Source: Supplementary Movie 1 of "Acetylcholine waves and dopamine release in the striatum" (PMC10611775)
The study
The authors image acetylcholine release in the striatum of head-fixed mice, test in brain slices how cholinergic interneurons affect dopamine release, and model how the two systems interact.

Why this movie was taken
It is part of the basic description of acetylcholine release in awake mice. Dorsal striatum neurons express the acetylcholine sensor GRAB-ACh3.0 (virus, hSyn promoter), viewed by widefield epifluorescence through a 3 mm cranial window over the right hemisphere. Mice were head-fixed on a treadmill in the dark. Top: ∆F/F0 video; the cyan outline appears to be the analysed region. Bottom: space–time plot of the signal averaged perpendicular to the mediolateral axis (L lateral, M medial, in µm; colour scale −1 to 3, apparently z-score). The central black line marks the frame shown above; black points mark the location of maximal activity. Acquired at 20 Hz (50 ms per frame), about 4.9 s, slowed 12.5-fold. No scale bar on the video.

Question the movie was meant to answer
How is acetylcholine release distributed across the dorsal striatum, and how does it change over time?

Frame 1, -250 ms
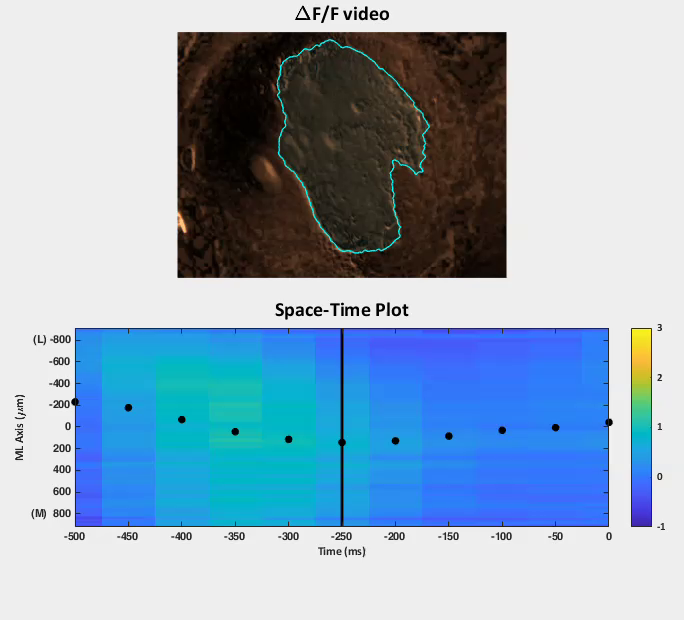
The dorsal striatum's acetylcholine comes mainly from cholinergic interneurons, which are only about 1-2% of its neurons but fire tonically and send out dense, overlapping axons. Acetylcholinesterase clears the transmitter quickly, so the extracellular level follows recent, local release. From other work, this acetylcholine excites dopamine axons through nicotinic receptors, while dopamine inhibits the interneurons through D2 receptors (PMC10511323). GRAB-ACh3.0, a muscarinic-receptor-based sensor on the membranes of striatal neurons, reports extracellular acetylcholine rather than interneuron spikes. The recording asks whether release rises uniformly or is organised across space and time in an awake mouse.

At this moment the striatum is coming down from a modest, broad release event. Central and medial signal peaked about 100 ms earlier, near 1 and 0.8 on the plot's scale, one frame after the lateral crest. Lateral signal is now near zero while centre and medial tissue still read about 0.4-0.65. The rise also began more strongly on the lateral-to-central side. Diffusion could not carry acetylcholine across a millimetre in 50 ms, so separate sites must have released it nearly together, slightly staggered by their inputs or by local interactions. The marker, which has moved roughly 400 µm medially in 250 ms, follows the weighted centre of activity more closely than the brightest band, so it gives no front speed.

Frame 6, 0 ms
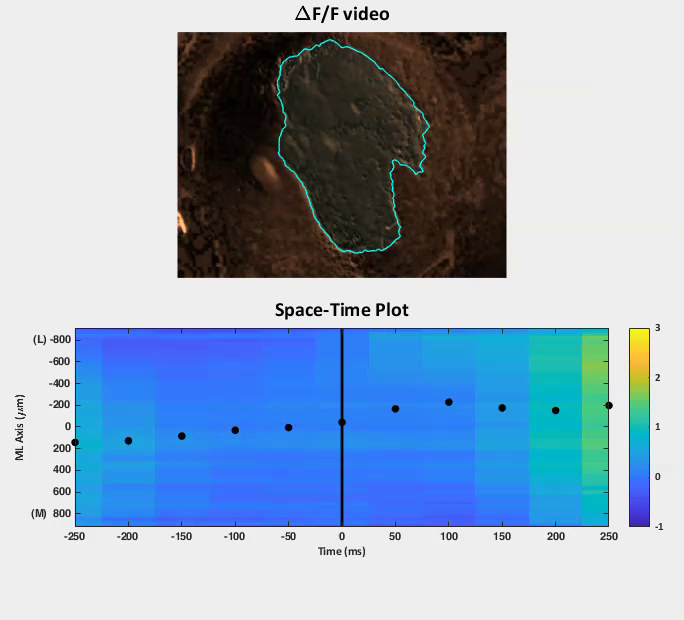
The striatum passes through a trough between acetylcholine events. From -250 to about -150 ms the remaining central and medial signal falls to near zero on the plot's scale, then stays low. Acetylcholinesterase can clear the transmitter this fast only if the interneurons have also cut their release, probably by pausing or falling out of synchrony. Dopamine acting on D2 receptors could contribute, but this movie does not measure dopamine. Because the sensor takes time to unbind, acetylcholine itself may have fallen faster still.

Lateral tissue leads in both directions: it dips lowest first, to about -0.25 between -200 and -150 ms, and is back above zero by 0 ms while the medial edge is still just below it. These differences are only 0.2-0.3 units, small enough to be ordinary variation in tonic firing, so the lead is tentative.

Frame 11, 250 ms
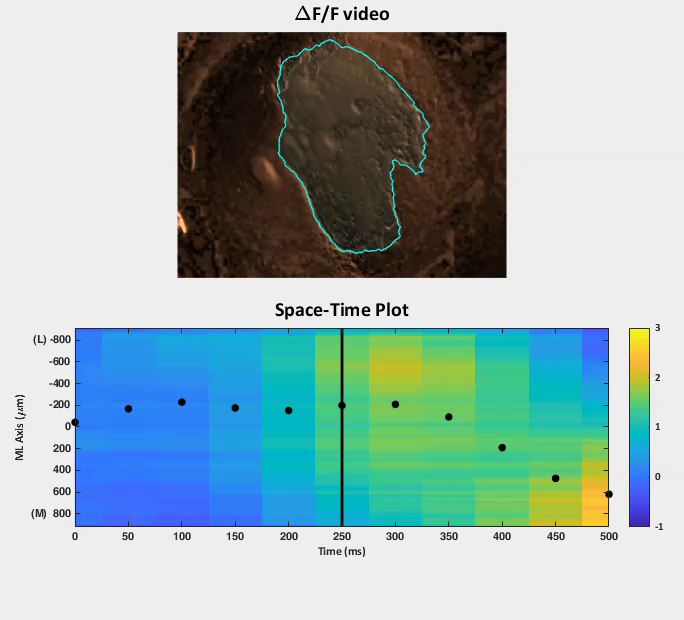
The cholinergic network is now driving a strong release event that started laterally and is recruiting the rest of the dorsal striatum. Acetylcholine creeps up in lateral tissue from 50 to 100 ms, then climbs steeply from 150 ms, with the medial rise clear only by 200 ms. Signal passes 0.5 near 90-130 ms laterally, 160 ms in the centre and 210 ms at the medial edge. By 250 ms the sensor reads about 1.5 laterally but only about 0.8 at the medial edge, a gradient that widefield light scatter probably softens.

This acceleration suggests that interneurons are becoming synchronised, probably by cortical and thalamic drive, perhaps with local positive feedback. From other work in the ventrolateral striatum, glutamate from both sources is needed for acetylcholine release (PMC10511323). The front is staggered by about 100 ms over 1.5 mm, so recruitment is not simultaneous. That alone does not prove propagation: a lateral region that is simply driven earlier would look the same.

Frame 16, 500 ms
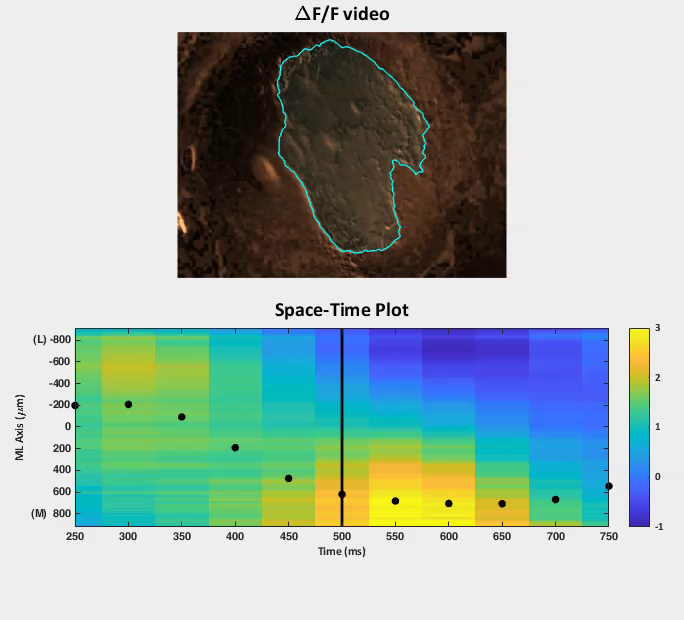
The dorsal striatum is now handing acetylcholine release from lateral to medial tissue, rather than raising and lowering it everywhere together. Lateral signal peaks near 2 at 300 ms and falls to about zero by 500 ms, while medial signal climbs from about 0.8 to 2.4. The plotted maximum shifts roughly 800 µm in 200 ms, but it follows the weighted centre of activity, so its 4 mm/s is only a rough measure of the handover. Diffusion over that distance would take many minutes, whereas axonal conduction would be far quicker, so local release must be switched on in sequence.

A relay between neighbouring cholinergic and dopamine axons could do this, as could inputs with staggered timing. The centre crests modestly, near 1.6, together with lateral tissue at 300 ms rather than midway, and then sinks only to about 1.2. Two regional sources peaking at different times therefore remain plausible.

Lateral interneurons have probably paused or desynchronised, allowing acetylcholinesterase to clear the transmitter. They may have been braked locally, perhaps through dopamine and D2 receptors, or have lost their excitatory drive; both would look the same.

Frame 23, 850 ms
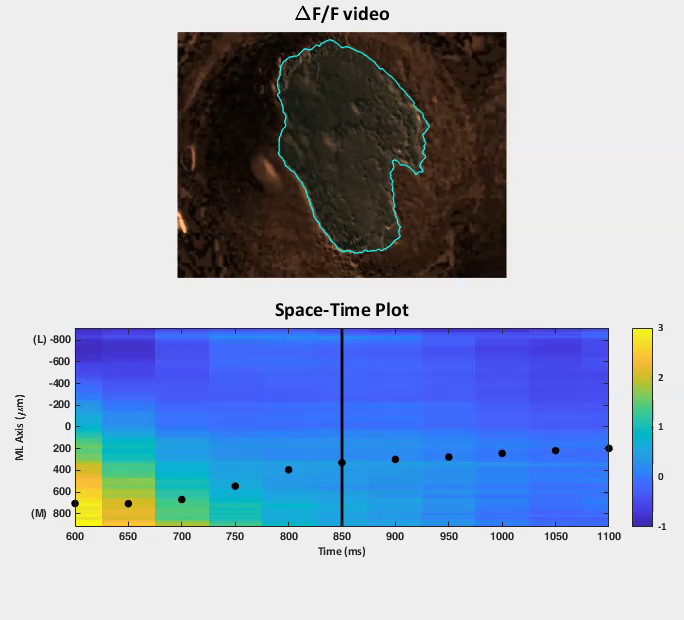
The acetylcholine event finishes at the medial side, and the striatum returns to a quiet state. Medial signal peaks near 3 at 550-600 ms, roughly halves by 700 ms and is about 0.5 by 850 ms. The shut-off is also ordered: signal falls through 1 laterally near 400 ms, in the centre near 580 ms and medially near 750 ms. Each region therefore gets a brief release episode, as a travelling wave or staggered inputs would produce.

While medial release is maximal, lateral tissue dips to about -0.8 at 600 ms, then recovers towards zero. Since the interneurons fire tonically, this undershoot suggests a pause that removes background release, perhaps through D2 receptors or the cells' own after-hyperpolarisation. If the scale is a z-score, however, below-zero values may be no more than a low phase of ordinary tonic release. Medial tissue shows no comparable dip, so the pause does not simply scale with the preceding release.

The marker's drift back towards the centre is probably not a return wave: the field is flattening, and medial tissue still reads slightly highest.

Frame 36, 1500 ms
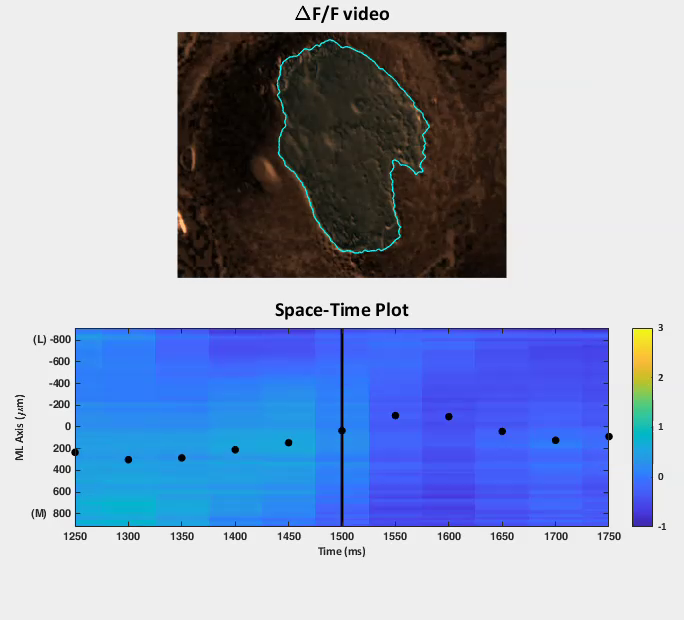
The striatum produces a second, much weaker acetylcholine event instead of another strong wave. The whole region first sinks to a trough at 1050 ms, about -0.6 laterally and -0.15 at the medial edge, then recovers between 1150 and 1250 ms. It reaches only about 0.2 laterally and 0.7 at the medial edge. Probably fewer interneurons fired together, or their shared drive was weaker.

Medial tissue reads higher mainly because it starts from a higher level: both sides rise by about 0.8-0.9. Lateral tissue is slightly ahead, crossing half of its rise some 40 ms before the medial edge, cresting one frame earlier (1250 against 1300 ms) and falling first, to about -0.4 by 1400 ms. The lateral lead therefore survives in faint form.

The centre does not fit a simple sweep. It holds a modest plateau near 0.45 until 1450 ms, after lateral signal has dipped and while the medial edge is fading. A second, local burst of input to central interneurons is one explanation. By 1500 ms release is collapsing centrally and medially too.

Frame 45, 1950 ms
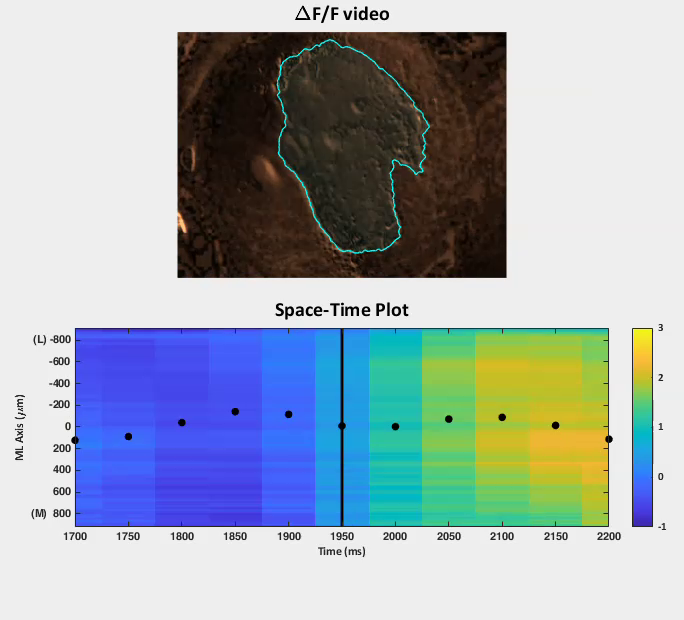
After about 300 ms of low release, the dorsal striatum is starting another acetylcholine event, this time with nearly the whole region recruited together. From 1550 to 1850 ms the sensor stays between about -0.1 and -0.65, apart from a faint centro-medial lift near 1700 ms. It then passes zero at about 1900-1920 ms and reaches about 0.4-0.5 by 1950 ms.

Medial tissue sits near -0.55 at 1600 ms after a weak release, whereas no such low followed its much stronger release near 550 ms. Low phases therefore do not track the amount just released, and shared withdrawal of input is as plausible as local dopaminergic braking.

The lateral side begins to lift after 1750 ms while medial tissue is lowest at 1850 ms, but once the steep rise begins, lateral and medial signal cross zero within about 25 ms, less than one frame. Such a broad onset fits shared cortical or thalamic drive better than slow site-to-site relay. Interneurons rebounding together from reduced firing could also contribute.

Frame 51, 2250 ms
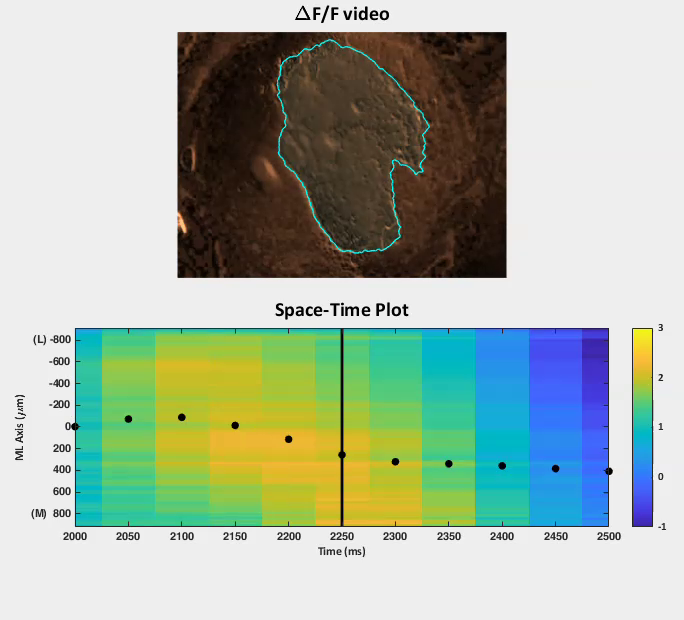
The dorsal striatum turns its near-simultaneous start into a second strong lateral-to-medial sequence of acetylcholine release. All regions rise steeply to about 1 by 2000 ms, but they stop rising in order: lateral tissue peaks near 2 at 2100-2150 ms, the centre slightly above 2 at 2150-2200 ms, and the medial edge at a similar level around 2250 ms, when lateral signal is already about 1.5.

A shared drive probably starts the event, while local brakes or staggered inputs decide when each region stops. Dopamine released by acetylcholine's nicotinic action on its axons could be such a brake, but is not measured here. Peaks cover roughly 1,400 µm in 100-150 ms, about 10 mm/s, against about 250 ms from lateral to medial crest in the first strong event, and with more regional overlap. One fixed conduction speed is therefore unlikely.

The centre now has its own crest, weakening my two-source idea. Lateral tissue has crested before medial tissue in each event so far, weak or strong.

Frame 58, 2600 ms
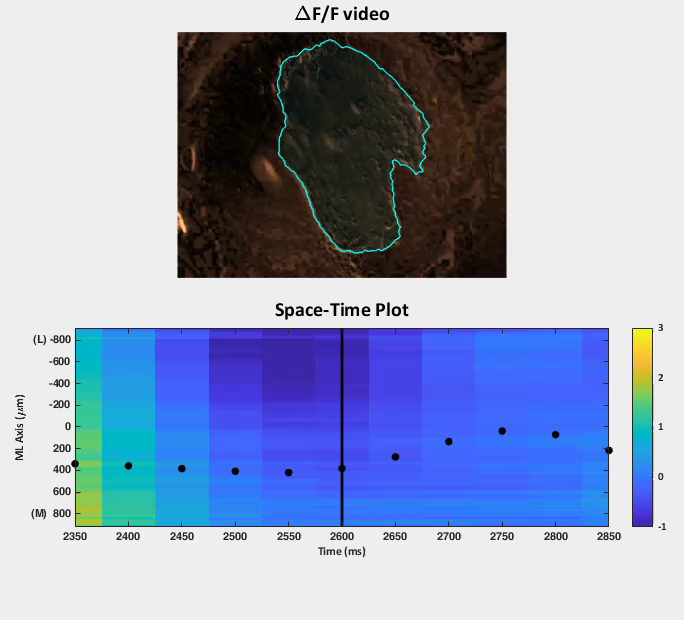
The dorsal striatum switches off acetylcholine release from lateral to medial, then falls quiet. Signal drops through about 1 laterally near 2330-2350 ms, centrally near 2380 ms and medially just after 2400 ms. That spread is under 100 ms, against over 300 ms in the first strong event, so the regions now keep closer step in stopping as well as starting. Whatever ends release therefore acts at variable relative times, as changing inputs or adjustable local feedback could do.

Lateral tissue again overshoots downward, to about -1 at 2550 ms, while medial tissue levels off near zero despite a comparable peak. This lateral dip goes below the preceding lull of about -0.5, so lateral interneurons probably pause or fire less rather than simply returning to tonic firing. Its return after a second strong event suggests regional differences in braking, such as D2 sensitivity or after-hyperpolarisation, or in withdrawal of excitatory drive. In other work, acetylcholine dips paired with dopamine peaks are concentrated in the anterior dorsolateral striatum (PMC12871720), which would suit a stronger lateral brake.

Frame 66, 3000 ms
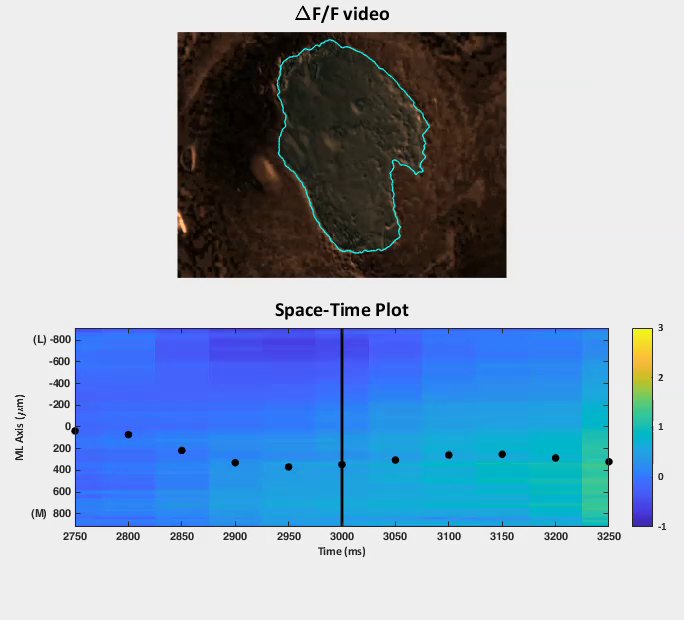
The striatum stops moving as one unit: lateral acetylcholine recovers and then slips again, while medial release begins a slow climb. Lateral signal rises from about -0.9 to near zero by 2750-2800 ms, as its interneurons probably resume tonic firing. The far lateral strip then falls to about -0.5 at 2900-2950 ms, as medial tissue rises from near zero to about 0.5 by 2950-3000 ms.

Opposite changes argue against a single shared drive here and suggest region-specific cortical or thalamic inputs. The new lateral dip follows no strong lateral release, so after-hyperpolarisation from a burst is an unlikely cause; still, it is shallow enough to be ordinary fluctuation in tonic release.

Medial signal gains only about 0.5 in 150 ms, whereas strong events gained over 1 in the same time. Medial interneurons are therefore probably being recruited gradually rather than synchronised abruptly. Activity now builds on the medial side first, unlike the earlier events.

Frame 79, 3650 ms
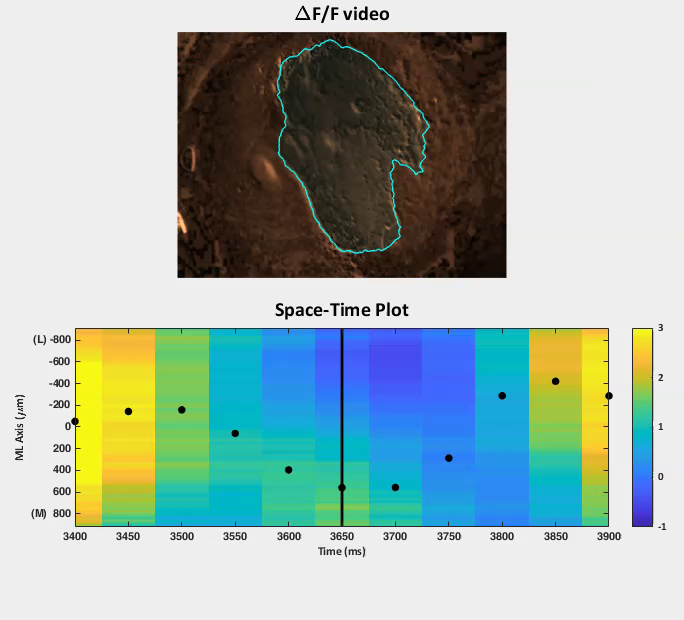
The dorsal striatum produces its strongest acetylcholine event so far, and this time the order is reversed, from medial to lateral. The slow medial ramp accelerates after 3250 ms: signal passes 1 near 3220 ms medially, 3250 ms in the centre and 3310 ms at the lateral edge. The centre exceeds the scale's limit of 3 at 3350-3400 ms, and tissue brightness suggests a true crest near 3.4. Medial release also ends first, at about 1 by 3500 ms when lateral tissue still reads about 1.6.

Lateral-first order is therefore not built in, even for strong release. Intrinsically faster lateral braking cannot set every sequence; the starting site, probably chosen by input, matters too.

Around 3550 ms signal is about 0.8-1.1 throughout. Medial acetylcholine then rebounds to about 1.5 by 3650 ms while lateral signal drops just below zero. The rebound appears first along one anteroposterior side of the medial tissue, a difference that the mediolateral average hides. Clearance alone cannot raise the signal, so medial interneurons probably release again, through fresh input or reactivation from neighbouring tissue. The lateral low so far, about -0.25, is too shallow to identify a pause.

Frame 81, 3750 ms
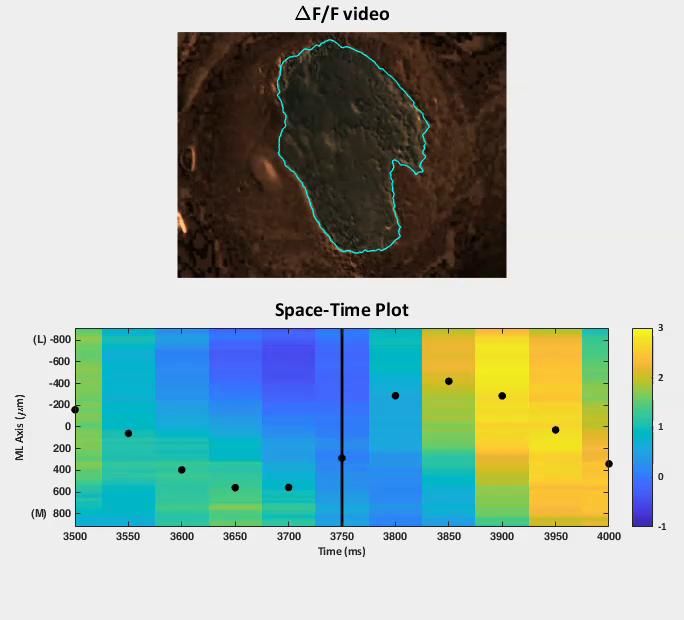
The dorsal striatum closes its medial rebound and almost immediately readies lateral tissue for another rise. Medial signal drops from about 1.5 to 0.4-0.5 in 100 ms, so the renewed release was brief and acetylcholinesterase cleared it quickly. Lateral tissue bottoms near -0.45 at 3700 ms and turns upward by 3750 ms while medial signal is still falling. This is a much shallower dip than after the first two strong events (about -0.8 and -1), despite a larger release, so any pause does not scale with the preceding burst.

By 3750 ms the whole region lies between about -0.2 and 0.5. It reaches this low state only briefly, against some 300 ms of quiet before the 1950 ms onset.

Lateral tissue, first to fall silent, may simply recover first. That cannot be a general rule, since medial tissue led the previous event after lateral tissue had switched off first. Regional input timing therefore remains as plausible as local recovery.

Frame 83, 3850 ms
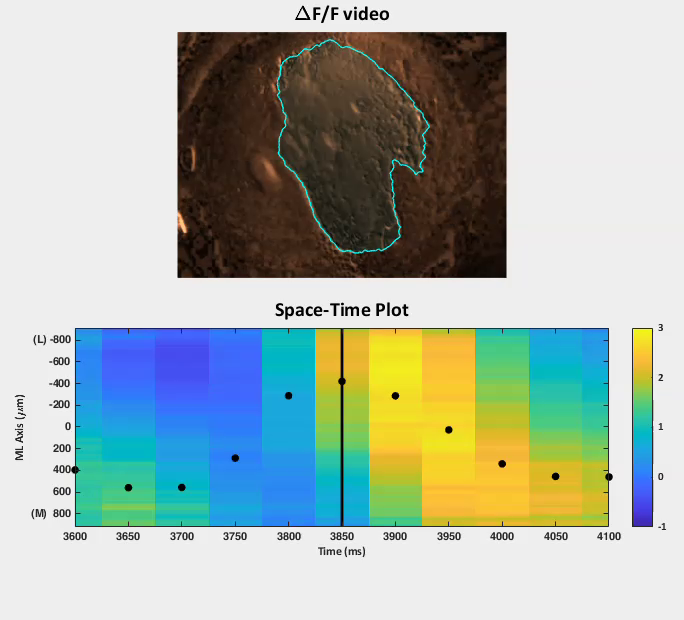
Lateral cholinergic interneurons launch a new burst of acetylcholine release before medial tissue joins. Lateral signal jumps from about -0.1 to 0.9 to 2.2 in two frames, so the cells were probably synchronised abruptly. Medial signal is still slipping to about 0.2 at 3800 ms and reaches only about 0.7 by 3850 ms.

The order is therefore set at the start, one to two frames apart. I earlier suggested that a shared drive starts events and local brakes set the order; that cannot explain this one. Lateral-first input, or a lateral source recruiting neighbours, fits better. Medial tissue released about 200 ms ago, so residual inhibition could also delay it.

Signal declines gradually from lateral to medial tissue at 3850 ms, without a sharp border, and the same slope appears in a strip of tissue of constant width. Recruitment is therefore graded along the axis rather than confined by a functional boundary, though scattered light would also smooth a real one.

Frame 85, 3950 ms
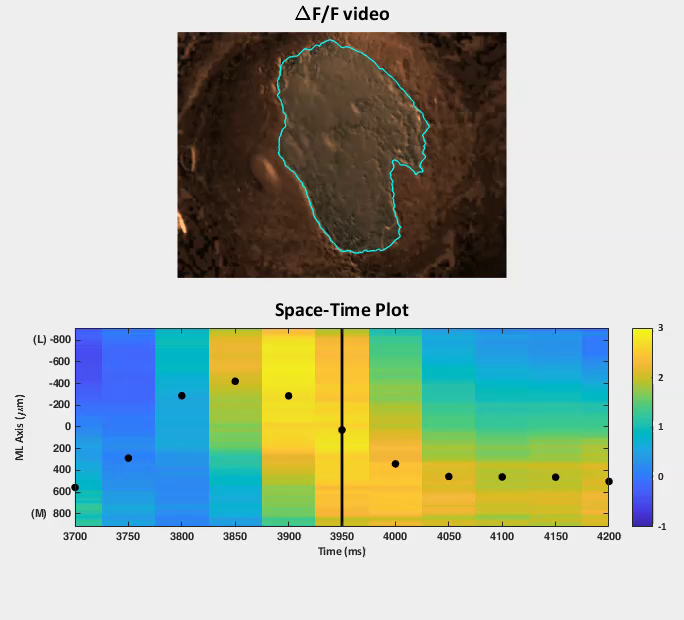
The dorsal striatum completes a lateral-to-central handover, with acetylcholine release now overlapping across the whole region. Lateral tissue peaks near 2.8 at 3900 ms, above its crests in the first two strong events. By 3950 ms it has eased to about 2.4, the centre reads about 2.7 and medial tissue has climbed from about 0.7 to 2.3 in 100 ms. Medial interneurons therefore start late but are recruited strongly, so any inhibition left by their recent release ends quickly.

The crest moves from lateral tissue to the centre, roughly 600-700 µm, within one 50 ms frame. That is at the limit of the sampling, so fast relay and staggered input cannot be separated. In the tissue the front is oblique: one anteroposterior flank of the window joins ahead of the rest at the same mediolateral level. The true direction of spread is therefore not purely mediolateral, and regional input maps or recruitment between neighbours could both give that slant.

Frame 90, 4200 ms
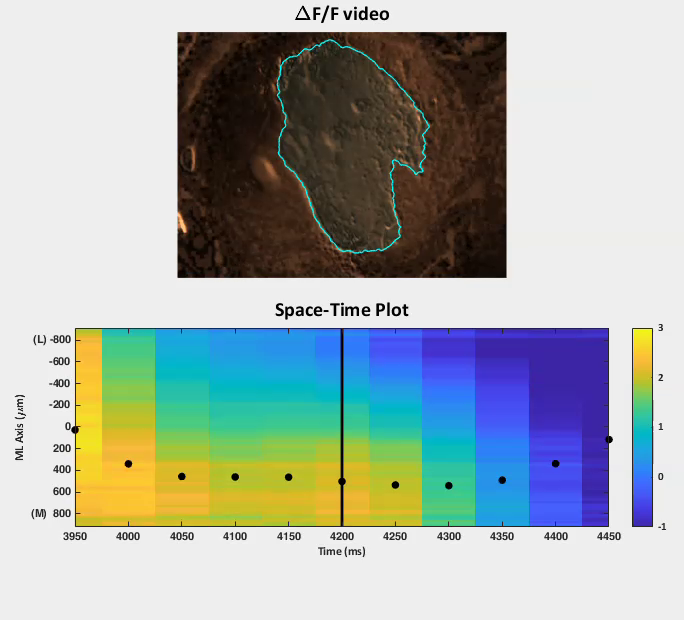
The acetylcholine wave stalls in medial striatum, where cholinergic interneurons sustain release while lateral tissue shuts down. Lateral signal falls from about 2.4 to 0.6-0.8 in 100 ms, then drifts to about zero by 4200 ms. Medial signal crests near 2.4 at 4000 ms and then holds at about 2-2.2, while the centre holds near 1.4. The activity maximum stops around 450-500 µm.

Acetylcholinesterase would empty this tissue without fresh supply, and the quick lateral fall shows that the sensor could report it. Medial cells therefore probably keep firing under continuing regional input. A relay that simply passes through each site would not hold a gradient for some 150-200 ms. If release triggers its own brake, perhaps via dopamine, that brake has no fixed delay: it may be weak here, or outweighed by excitation.

The regions stop much further apart than they started, when their onsets were only one to two frames apart. Separate regional control of stopping, as well as of starting, seems to shape this event.

